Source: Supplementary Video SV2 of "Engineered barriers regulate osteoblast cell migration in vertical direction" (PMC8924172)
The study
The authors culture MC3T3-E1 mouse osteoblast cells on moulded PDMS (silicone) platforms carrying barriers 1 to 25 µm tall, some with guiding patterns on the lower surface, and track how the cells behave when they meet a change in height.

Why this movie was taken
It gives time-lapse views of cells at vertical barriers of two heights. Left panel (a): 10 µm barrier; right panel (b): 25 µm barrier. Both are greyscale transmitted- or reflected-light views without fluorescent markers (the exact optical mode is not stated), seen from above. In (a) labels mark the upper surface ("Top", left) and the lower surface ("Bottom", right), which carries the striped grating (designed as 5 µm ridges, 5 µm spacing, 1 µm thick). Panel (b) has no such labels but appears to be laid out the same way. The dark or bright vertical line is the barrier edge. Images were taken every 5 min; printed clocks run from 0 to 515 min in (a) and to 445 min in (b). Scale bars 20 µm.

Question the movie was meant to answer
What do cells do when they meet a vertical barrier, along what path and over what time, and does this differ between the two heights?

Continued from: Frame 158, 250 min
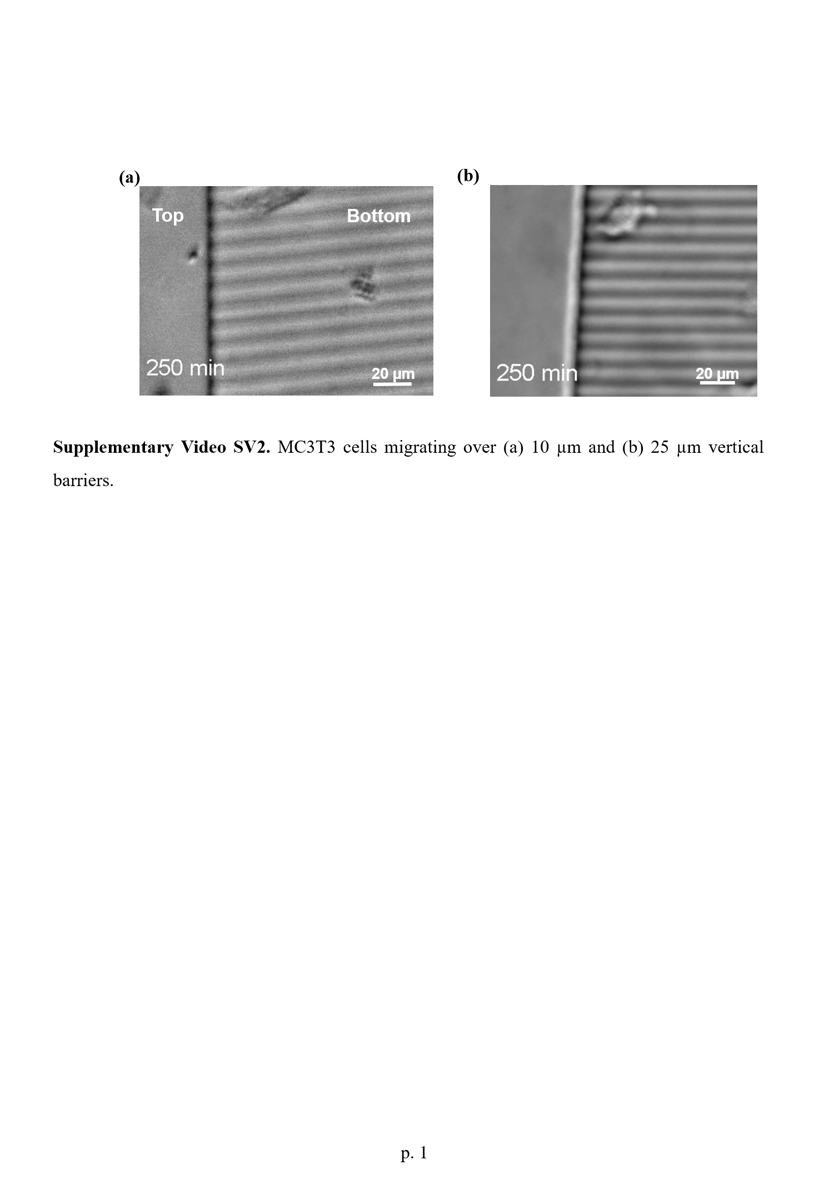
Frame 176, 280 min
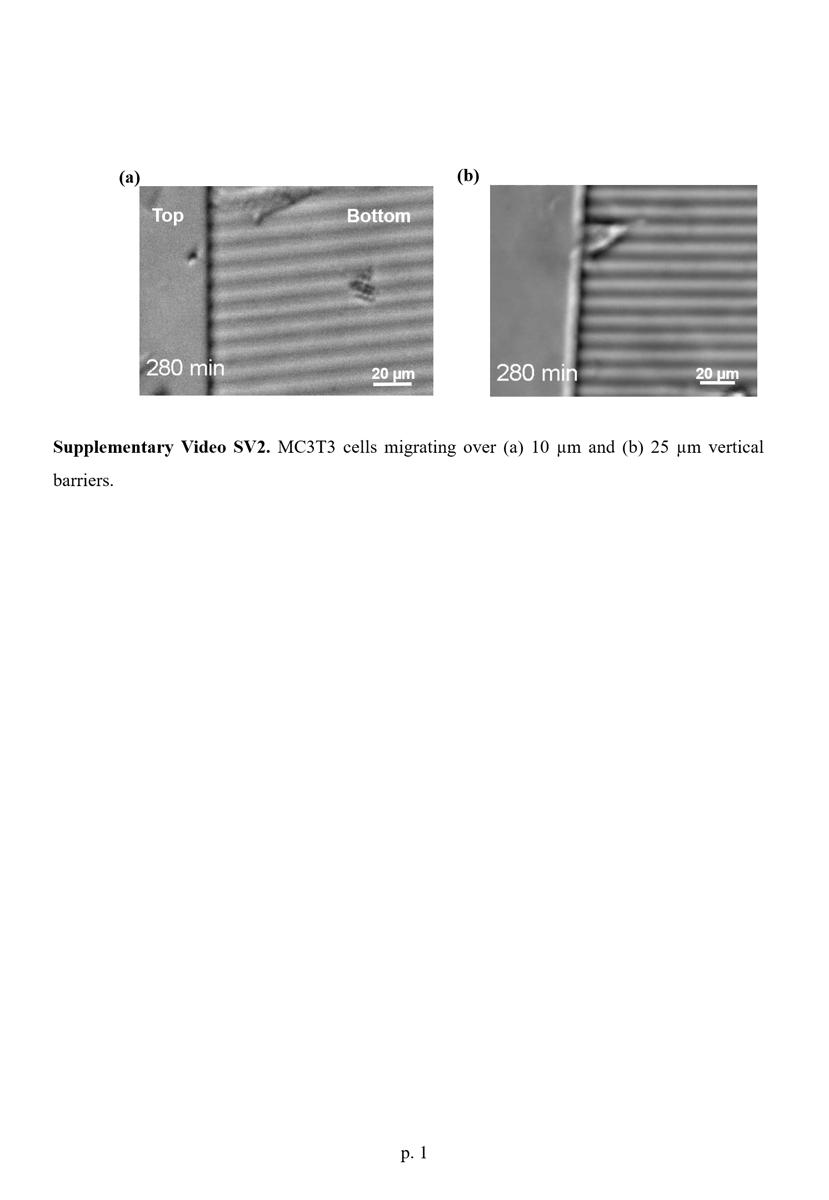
The osteoblast at the 25 µm barrier brings its body back to the wall along the process it had kept at the foot. It first changes shape nearby, the process growing faint at 260 min and thick again by 265 min. The body aligns with the ridges by 270 min and the front forks against the wall at 275 min. By 280 min the body has drawn up to the wall, leaving a thin, oblique tail on the floor, with a small projection at the rim. Front adhesion followed by contraction would explain this order, and contact guidance may have helped steer it. Its contact has widened more than 10 µm along the wall, perhaps finding a new foothold, but the cell has not crossed.

Its neighbour shows again at the field margin from 245-255 min and leaves by 275 min.

At the 10 µm barrier, the cell probably touches the wall for the first time: its flat, faint leading margin reaches the foot as a thin strand at 265 min and stays at or close to it through 280 min. Meanwhile the thicker part of the cell puts out a short side process across the ridges at 265-280 min, against guidance, over 20 µm from the wall.

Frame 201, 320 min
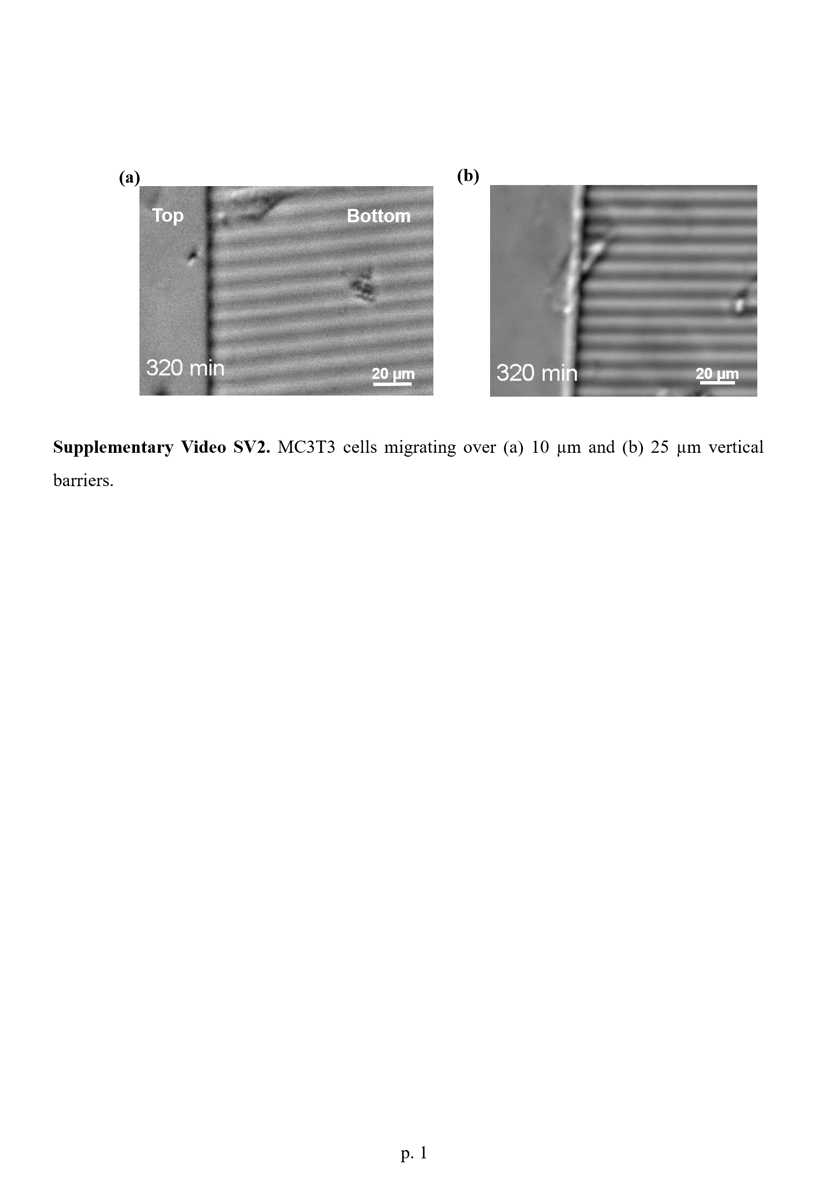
The osteoblast at the 25 µm barrier gains its first lasting hold on the upper surface. From 285 min it stretches obliquely from the floor up to the rim, where its narrow tip stays at or past the edge instead of retracting. The tip swells by 310 min, and by 320 min it has spread about 30 µm along the rim and up to 10 µm onto the top, while the part on the floor shortens. Integrin adhesions on the upper surface have probably matured enough to bear actomyosin tension, which earlier contacts could not. The long tail may have helped by leaving the front anchored while it searched. Crossing is under way but incomplete, and the nucleus cannot be located.

Another compact cell, possibly the former neighbour, enters at the far margin from about 300 min.

At the 10 µm barrier, the cell makes clear but thin contact with the wall: its flat leading margin meets the foot from 285 min and forms a small knot there at 295-300 min. Thin extensions then run along the foot at 305-320 min as the thicker front follows to within a few micrometres. The cell is probably laying down its first adhesions at the corner before its bulk arrives.

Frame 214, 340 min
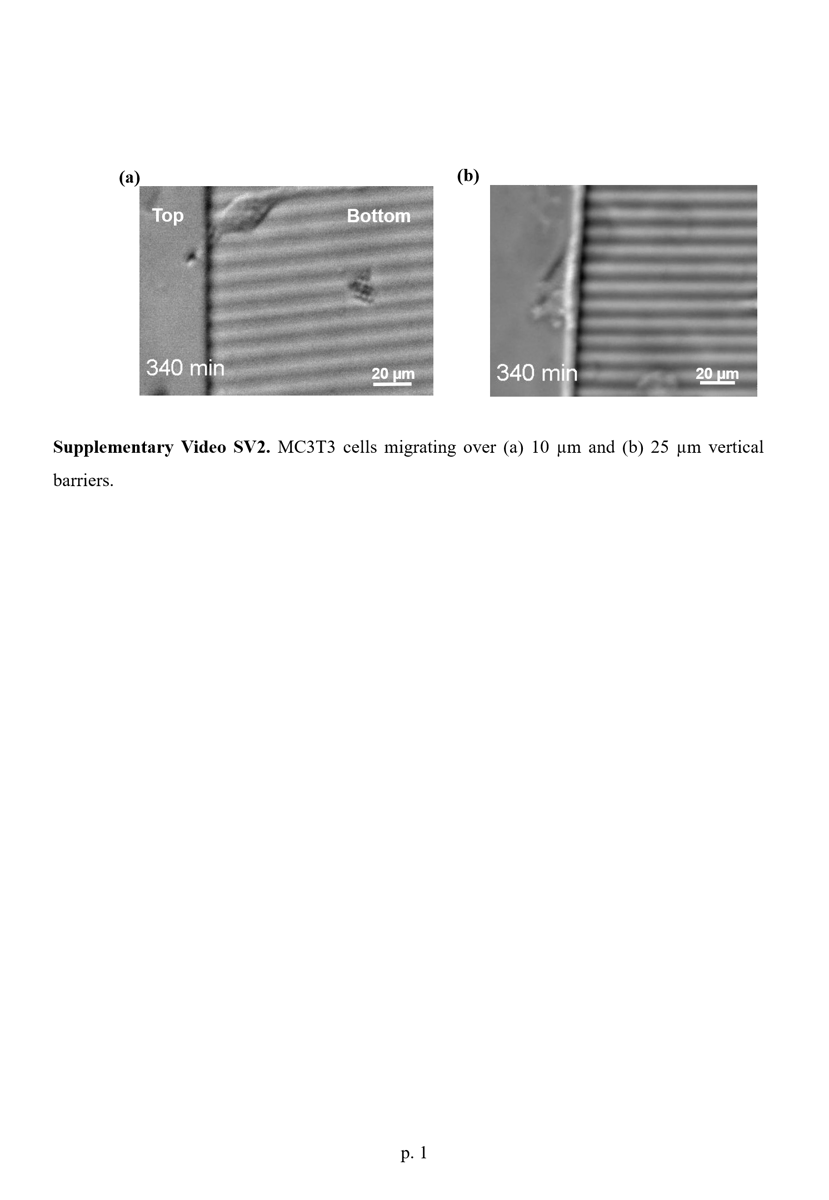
The osteoblast at the 25 µm barrier completes its climb in projection, and the last step is fast. The roughly 20 µm of cell still on the floor at 320 min is gone by 325 min, leaving only a bright knot at the rim, which fades by 330 min. A sudden rear release and actomyosin contraction against the new upper adhesions would explain this. The cell then spreads on the top, its ragged front reaching about 20 µm past the edge by 340 min while one side stays along the rim. Material on the vertical face would be hard to see from above, and the nucleus is still not resolved. Lasting foothold to floor clearance took about 40 min, after hours of failed attempts, supporting grip as the limiting step. A faint ruffling margin that enters the upper surface from the field edge at 330-340 min, separate from the climber, is probably another, very flat cell.

At the 10 µm barrier, the cell turns its thin touch into a held contact: its tapered front is at the edge by about 325-330 min and stays there, with a thicker body behind and a long tail along the ridges. It has not visibly crossed.

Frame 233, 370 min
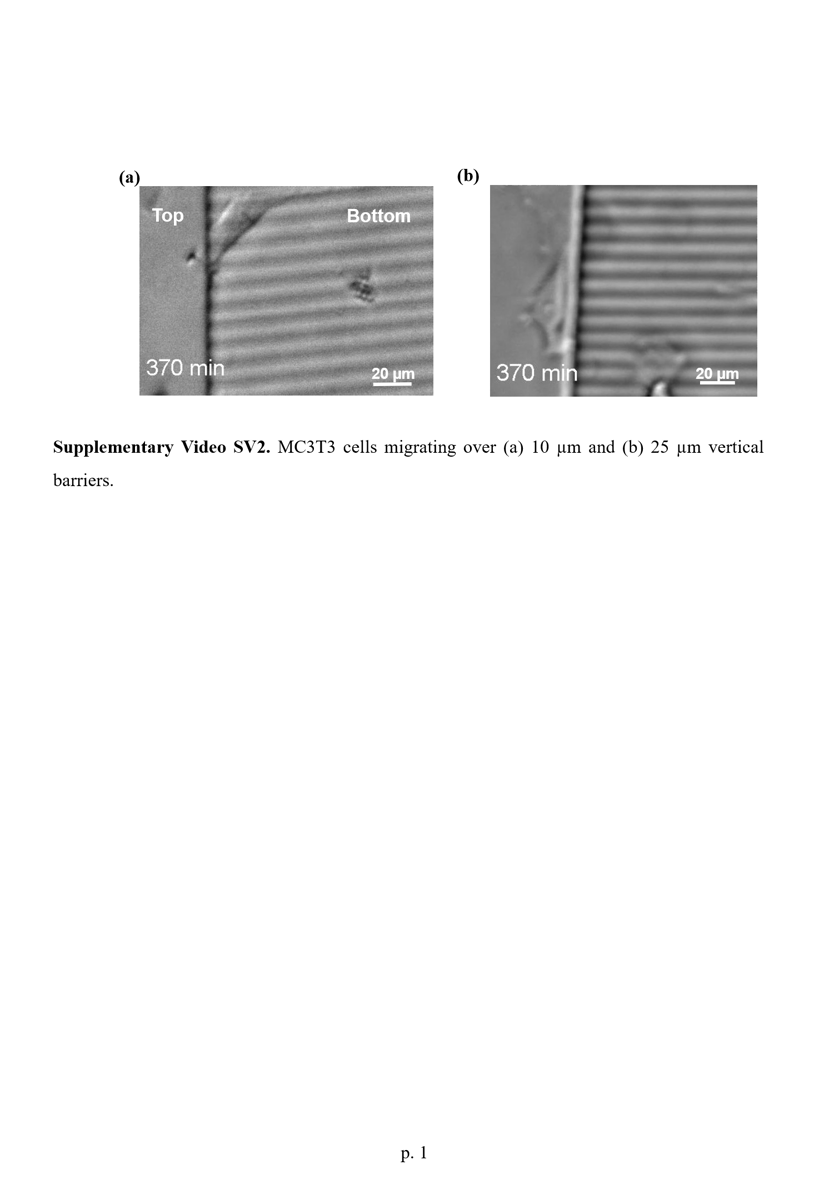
The osteoblast at the 10 µm barrier turns its narrow wall contact into a broad one. Its body flattens from a thick spindle into a fan, and its leading edge extends nearly 20 µm along the foot of the wall by 370 min, while a tail still lies along the ridges. Lamellipodial spreading has probably turned sideways where the wall blocks it, adding adhesions there. No part clearly lies on the upper surface, so about 40 min of held contact, after thinner touches, has not yet produced a crossing.

The osteoblast that climbed the 25 µm wall stays on top, supporting a true crossing. It remains beside the rim, however: its pointed processes extend and retract, with small knots at their tips around 350-360 min, and by 370 min it is thin and spread for about 50 µm along the edge. It has probably not yet repolarised for travel inward. The other flat cell on top extends ruffles along the rim toward it.

On the floor below, another cell moves in from the margin and spreads, with a bright, rounded body beside it from 365 min, possibly a weakly attached cell.

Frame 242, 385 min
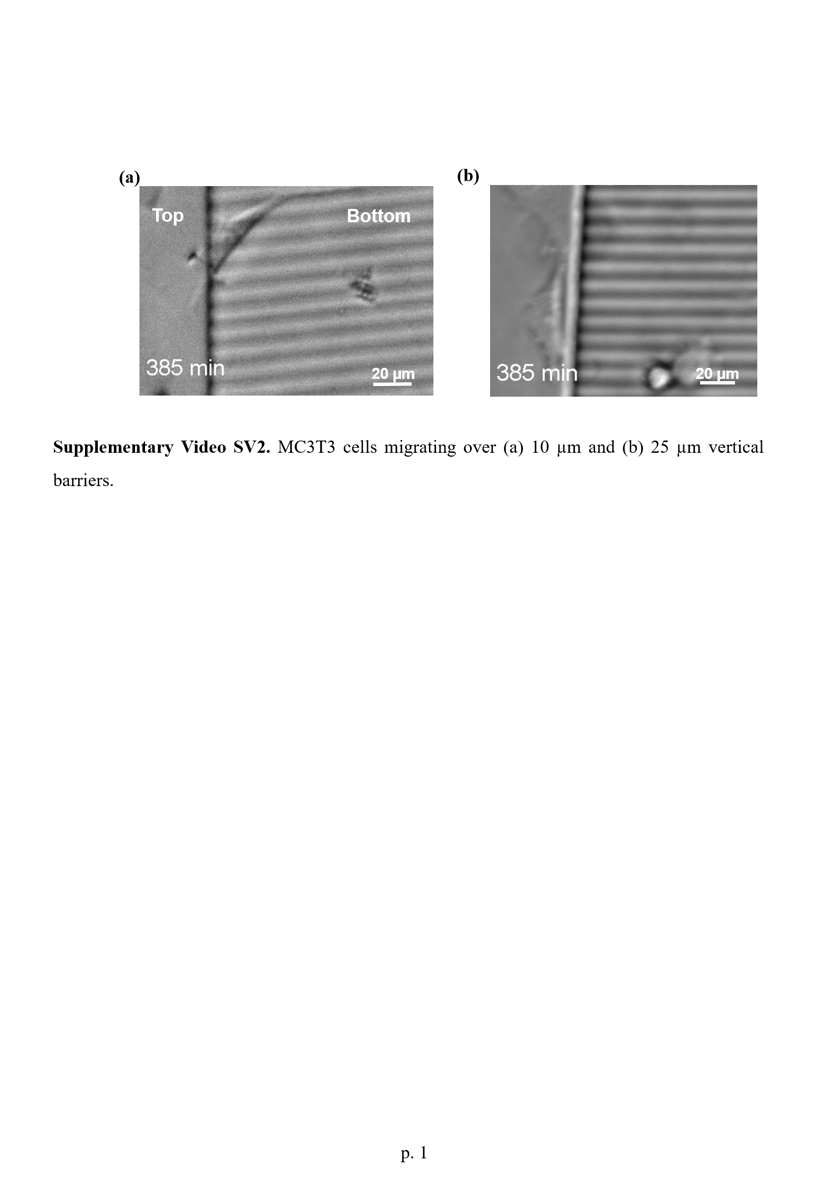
The osteoblast at the 10 µm barrier probably makes its first reach onto the upper surface, about 50 min after its front first held at the wall. A faint, thin extension appears past the edge at 380 min, reaching about 8 µm onto the top, and is still there at 385 min, next to the wall contact. Meanwhile the fan-shaped body narrows, and its free side draws into a taut, slightly concave edge running from the wall to the tail. This suggests actomyosin tension between a firm front adhesion and the rear. The body remains on the floor, so this is a foothold at most.

The osteoblast that climbed the 25 µm wall still hugs the rim. Its knotted processes at 375 min give way to a thinner, fainter margin by 385 min, without net inward travel. The outline of the other flat cell now reaches the rim close to the climber's end, so the two may be touching.

On the floor, the bright rounded cell comes fully into view beside its spread neighbour; weak attachment or mitotic rounding would both fit, and no division is visible.

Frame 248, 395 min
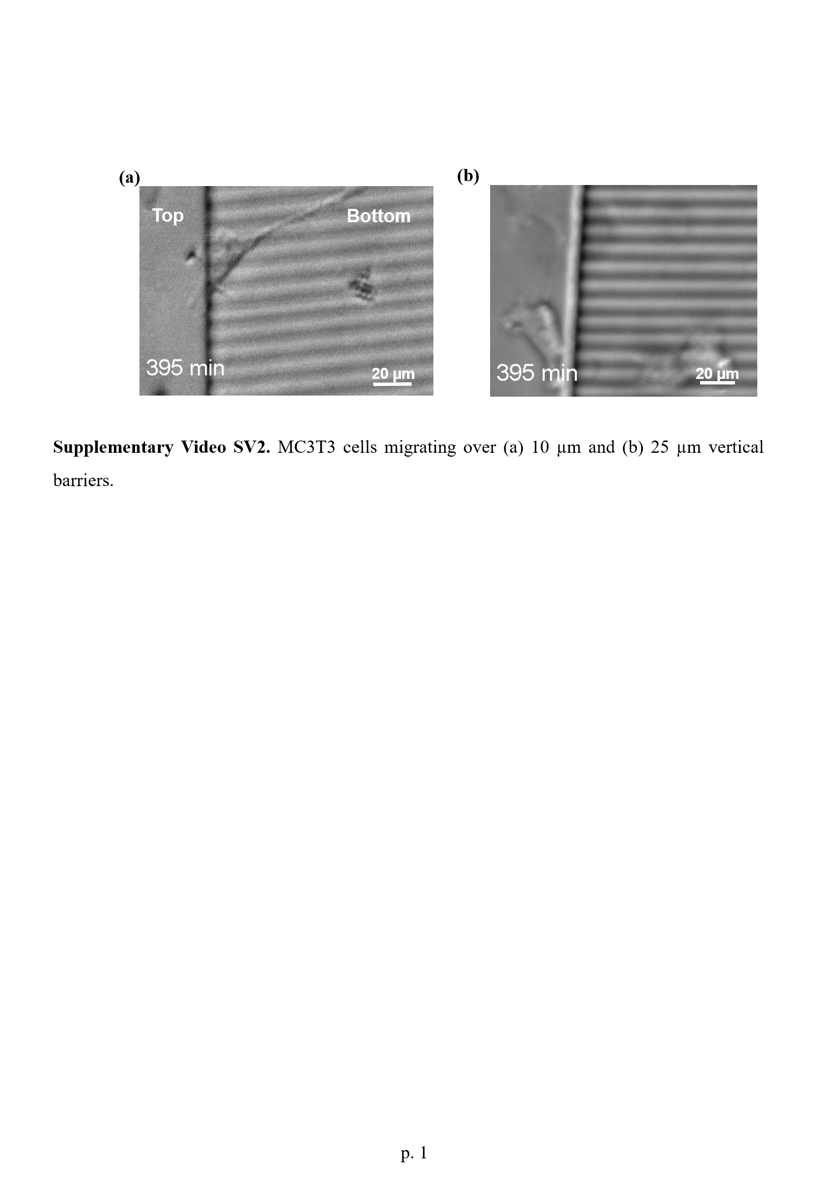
The osteoblast that climbed the 25 µm wall gives up its margin along the rim beside the other flat cell and briefly points inward. At 390 min it sends a pointed process inward between concave edges. By 395 min the tip is branched and nearly 40 µm from the edge, about 10 µm farther in 5 min, while the rim margin nearest the other cell has pulled back by about 40 µm. Contact inhibition of locomotion would fit: in colliding neural crest cells, protrusions repolarise away from the contact and traction pulls the cells apart (PMC4552721). Ordinary rear release behind a gripping front would also explain it, and touching is not certain. One end of the climber still lies at the rim.

The osteoblast at the 10 µm barrier puts itself under greater tension. Its curved tail straightens into a thin strand crossing the ridges obliquely, probably because adhesions along the tail released while its ends held. The body shrinks to a small, ruffled region at the wall, and faint extensions remain past the edge. The crossing is not complete.

On the floor by the 25 µm wall, the bright rounded cell loses that form by 390 min, and low, granular spread material lies there at 395 min. Re-spreading is likely; division cannot be excluded, but no cleavage is visible.

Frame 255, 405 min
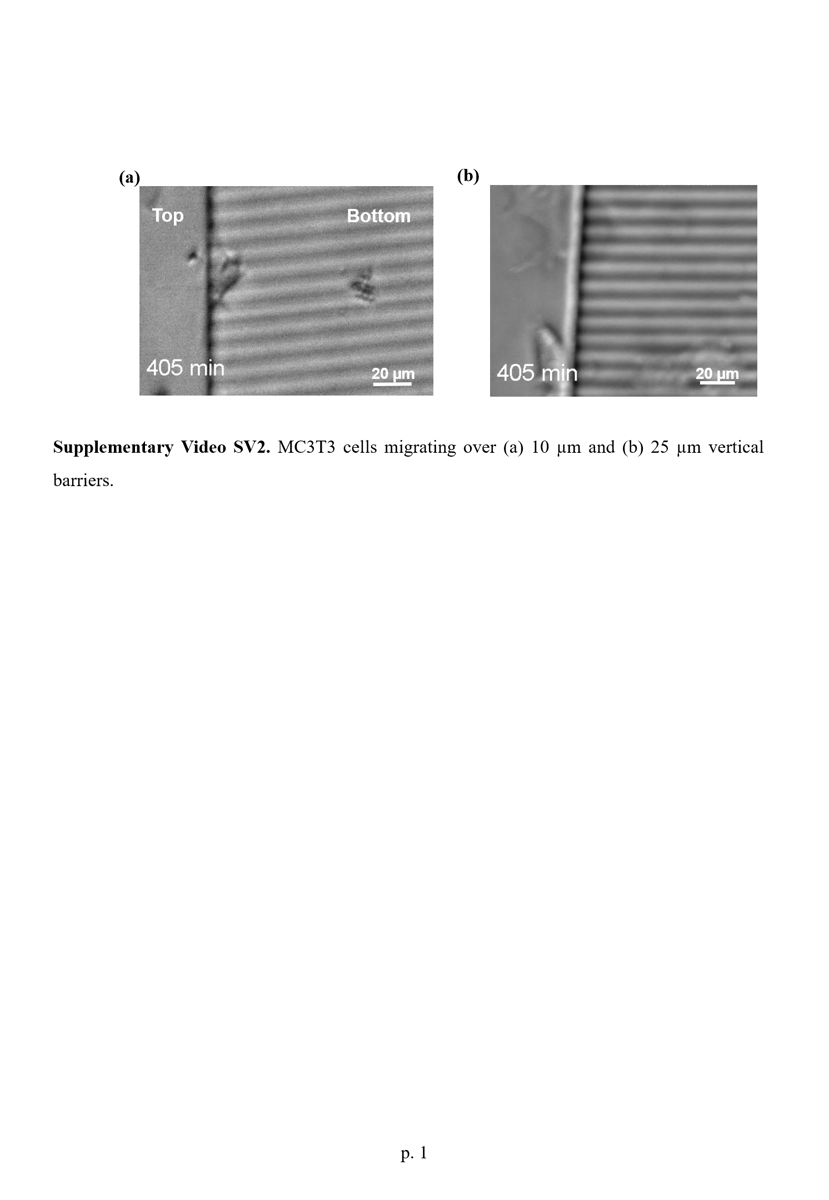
The osteoblast at the 10 µm barrier releases its rear. The taut tail, over 70 µm of it visible at 395 min, is gone by 400 min, leaving a compact body about 25-30 µm long at the foot of the wall. That is far faster than crawling, so the last rear adhesions probably gave way and stored tension recoiled the tail into the cell. No fragment is left in view, although breakage outside it cannot be excluded. The wall contact held. The thin reach past the edge draws back toward the rim at 400 min, but a faint margin remains along it and widens slightly by 405 min, while the body stays on the floor. Rear release therefore did not lift the cell at once; the upper foothold survived but was probably still weak.

The osteoblast on top of the 25 µm wall reverses its inward extension: its branched front withdraws by 400 min, and the cell becomes a narrow body beside the rim, its tip shifting roughly 10 µm along it away from the other flat cell and leaving a clear gap. The inward front therefore did not hold.

On the floor below, spread cell material persists without visible cleavage.

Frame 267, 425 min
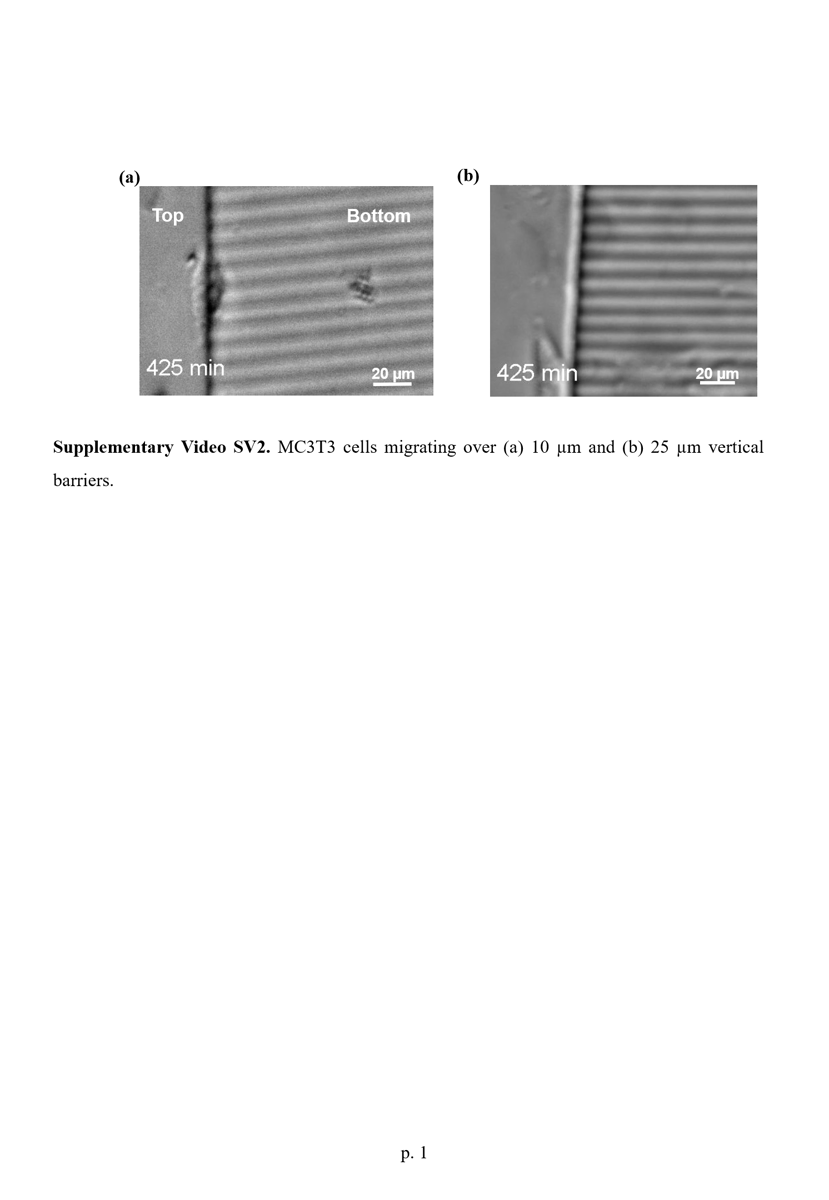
The osteoblast at the 10 µm barrier builds its first substantial hold on the upper surface, then lifts its body in one quick step. From 405 to 420 min its bulk stays a roughly triangular body at the foot of the wall, but the faint margin past the rim roughly doubles in area. By 425 min the free tip has drawn in, the body is pressed into a dark strip along the wall, and a ruffled margin spans about 40 µm of the rim, reaching several micrometres onto the top. Adhesions on the upper corner probably strengthened as this margin grew, then bore the contraction that lifted the body. With the rear already released, little on the floor could resist. The cell now straddles the edge roughly 95-100 min after its front first held at the wall; crossing is not complete and the nucleus is not resolved.

The osteoblast on top of the 25 µm wall stays beside the rim, its visible end a pointed wedge directed along the edge; the rest runs toward the field margin. The tip withdraws by several micrometres without renewed inward travel, while the other flat cell puts out thin processes across part of the gap. On the floor, a small process enters at the far margin from about 405-410 min and stays.

